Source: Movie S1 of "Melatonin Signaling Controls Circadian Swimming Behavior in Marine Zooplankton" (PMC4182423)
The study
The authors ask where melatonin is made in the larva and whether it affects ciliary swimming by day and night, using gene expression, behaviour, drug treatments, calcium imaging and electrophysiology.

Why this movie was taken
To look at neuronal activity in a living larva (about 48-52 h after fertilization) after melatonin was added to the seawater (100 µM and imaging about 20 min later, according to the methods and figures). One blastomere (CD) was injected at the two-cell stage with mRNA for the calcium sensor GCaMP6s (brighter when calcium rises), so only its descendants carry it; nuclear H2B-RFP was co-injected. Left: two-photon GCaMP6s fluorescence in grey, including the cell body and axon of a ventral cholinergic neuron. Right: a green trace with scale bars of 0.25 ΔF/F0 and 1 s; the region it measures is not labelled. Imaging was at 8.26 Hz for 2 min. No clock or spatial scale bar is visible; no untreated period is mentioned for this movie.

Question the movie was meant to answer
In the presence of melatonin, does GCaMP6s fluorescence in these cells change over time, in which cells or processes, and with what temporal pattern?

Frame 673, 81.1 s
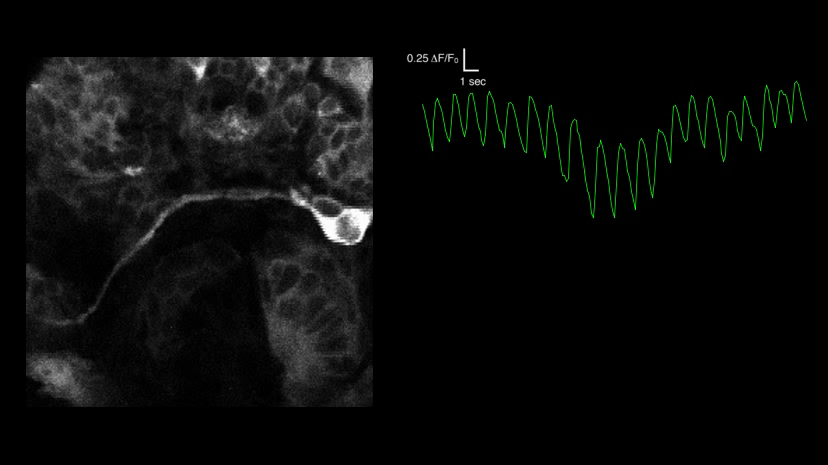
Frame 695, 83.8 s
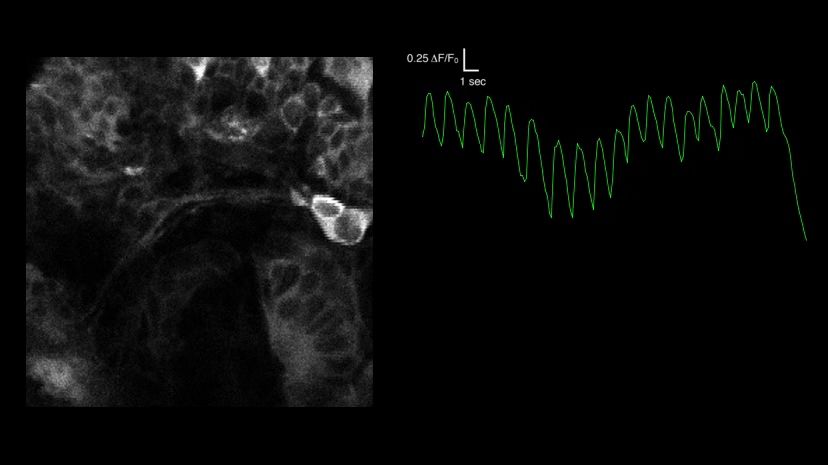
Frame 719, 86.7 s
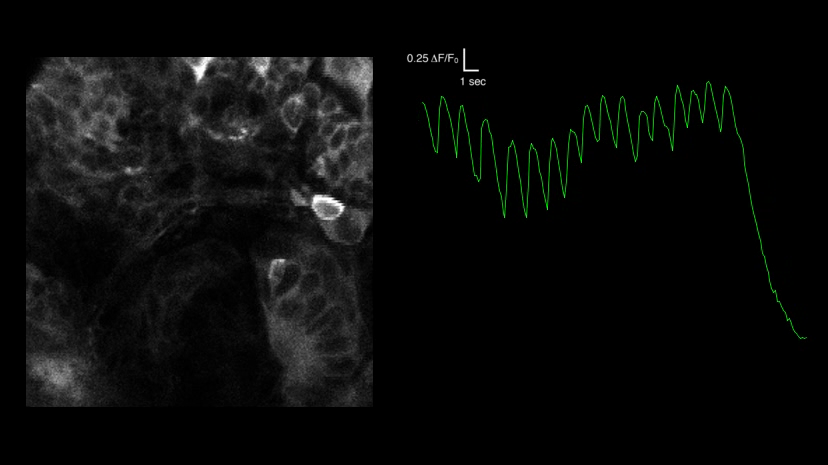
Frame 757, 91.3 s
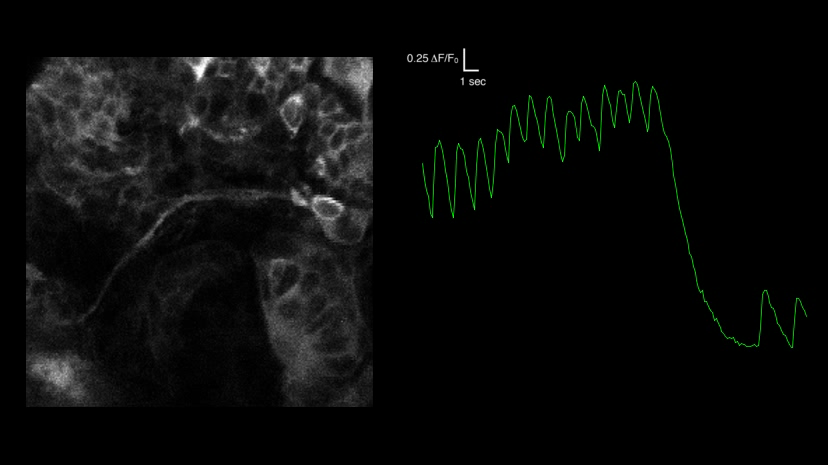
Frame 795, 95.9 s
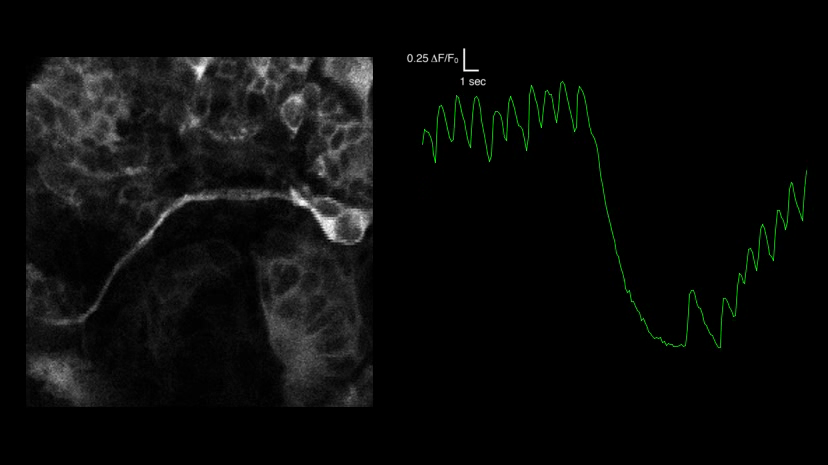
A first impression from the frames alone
Adjacent neuron switches on at the cholinergic neuron's last burst, twice. Seen: the neighbour's steep rise begins with the last cholinergic burst near 81.4 s and again near 117.5 s. Each time the cholinergic train then stops, and after the first pause the neighbour fades as bursting rebuilds. The rise precedes the first missed burst. The run-up differs: bursts were speeding up before the first switch and slowing before the second, so burst rate alone does not set the trigger. Inference: the last burst could help recruit an inhibitory partner, or a shared command could excite one cell and silence the other. The background does not predict paired opposite states in melatonin. Only two events, the second cut off by the end of the movie.

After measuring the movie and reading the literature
Neighbour neuron lights as the rhythmic neuron falls silent
In one melatonin-treated worm larva, a neuron touching the rhythmically bursting swim-control neuron switched on twice, each time during the last burst seen, and a region at the ciliary band brightened 1 to 2 seconds later; only the first of these silences is long enough to count as a clear pause.

What cannot be settled comes first. There is one larva, two switch-ons of one neighbour, no control movie and no identification of either cell. The second event has only 2.2 s of silence before the film ends, shorter than ordinary 2.7-2.9 s gaps elsewhere. So 'the train then stops' is proven once, not twice. Causation is untested.

What is seen is still clear. Above the rhythmic ventral neuron sits a second cell, dark for most of the film. It brightens nearly threefold from 81.1-81.6 s and about twofold from 117.6 s, and a blind detector finds only these two onsets. Each coincides with a burst of the rhythmic cell to within 0.24 s. The first is followed by a 7.0 s gap, the longest in the film. The cell's rim brightens while the adjacent soma dims, and its nucleus fills, so bleed-through or focus is not the cause.

The inhibitory-partner idea is weak: of two completed pauses of 5 s or more, one had a dark neighbour, and bursting resumed while the neighbour was still bright. A shared switch fits somewhat better. A region that Fig 5B places at the ciliary band rises about 1 and 2 s after the neighbour in 2 of 2 events, and tracks it over the whole film (r = 0.86, 0 of 458 shifts as large). The counts also speak against a tidy rule: 2 of 4 band episodes lacked the neighbour, and one did not stop the bursting. Over the whole film the axon is unrelated to the band (r = -0.14) or to the neighbour (r = 0.20); the strong opposition (-0.94 and -0.88) is confined to the last 40-50 s.

The source paper displays the neighbour as an unlabelled bright ring in Fig 5B. It states correctly that neighbours lack the rhythm; the neighbour traces in Fig 5D come from a longer recording and subtract a moving average. Figures 4, 6, 7, S4, S5 and S6 do not show the pair switching. The nearest known work, PMC5531833, already reports ventral cholinergic motor neurons synchronous and asynchronous with the ciliary band. My reading, that the rhythmic cell is asynchronous and its neighbour synchronous, is an inference from position and timing. What may be new is only the order under melatonin: a burst and the neighbour together, then the band region. Fast recordings of both cells and the band in many larvae, with and without melatonin, are the missing test.

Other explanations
1. THE NEIGHBOUR INHIBITS THE RHYTHMIC CELL, or its burst recruits the neighbour (about 15%). For: in event 1 the rise precedes the first missed burst. Against: 1 of 2 completed long pauses happened without it; about 70 other bursts did not switch it on; bursting resumed at 88.6 s while it was still bright. The axon did not decay faster than in the earlier pause (time constant 1.65 against 1.01 s), a weak test because of the sensor. Transient inhibition is not excluded.
2. COINCIDENCE with slow, independent or laser-driven activity (about 20%). For: two events, one truncated; the neighbour creeps up from about 40 s; other cells also turn on late; whole-film neighbour-axon correlation is null. Against: the neighbour-region match.
3. THE NEIGHBOUR IS SEROTONERGIC Ser-h1 (about 8%). Ser-h1 is anti-correlated with the MC cell and the band, and serotonin suppresses arrests. Against: the neighbour is positively correlated with the band region, and Ser-h1 somas lie lateral to the ciliary photoreceptors. If the region is not prototroch, the first argument fails.
4. BLEED-THROUGH, FOCUS OR MOVEMENT (about 2%). The neighbour brightens as the soma dims and the nucleus fills. Bleed could explain only a burst-locked ripple of about 0.7 grey levels.

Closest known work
PMC5531833 (Verasztó et al. 2017, eLife; opened in part) is the nearest. Same: in 2-day Platynereis larvae, ventral cholinergic motor neurons, explicitly linked to the 2014 cells, are active synchronously or asynchronously with the ciliary band (vMN-sync, vMN-async; Fig 7C-E, Video 9); Ser-h1 is anti-correlated with MC and the band; the circuit has two alternating phases. Differs: I saw no melatonin treatment there, and Video 9 was taken at 1.5 frames/s, too slow for this burst timing. What is left as new is only the fine timing under melatonin: neighbour onset within 0.24 s of a burst and 1-2 s ahead of the band region, 2 events in 1 larva. Its figures and videos could not be viewed.
PMC7017327 (review, passages opened): melatonin may act on cholinergic ciliomotor neurons; nothing on this pair in the passages returned.
PMC6294549 (startle circuit, passages opened): drive to MC, Loop and MN-ant cells closes cilia; nothing on this pair in the passages returned.
PMC5498132 (commentary): seen only in search results, not opened.

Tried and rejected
Focus shift, drift, repeated frames and bleed-through as the cause: rejected.
The neighbour as necessary for pausing: rejected by the 9.4-14.5 s pause.
Faster decay as a sign of active inhibition: not found.
A strict rule that each band episode ends bursting: rejected by the 96.3 s episode.
A whole-film opposition between the axon and either the band or the neighbour: not found (shift p = 0.78 and 0.74).
My earlier chance figure of 0.001 for both onsets falling at train ends is withdrawn as evidence: it counted the unproven train end at 117.8 s and used ends chosen after seeing the data.
The 'speeding up' before event 1: not supported once small bursts are detected.
The first band mask was partly chosen from event 1; a position-only region gave the same rise and a distant dark region stayed nearly flat.
The band region does not follow single bursts: 44 bursts, mean 0.07, s.e.m. 0.04.

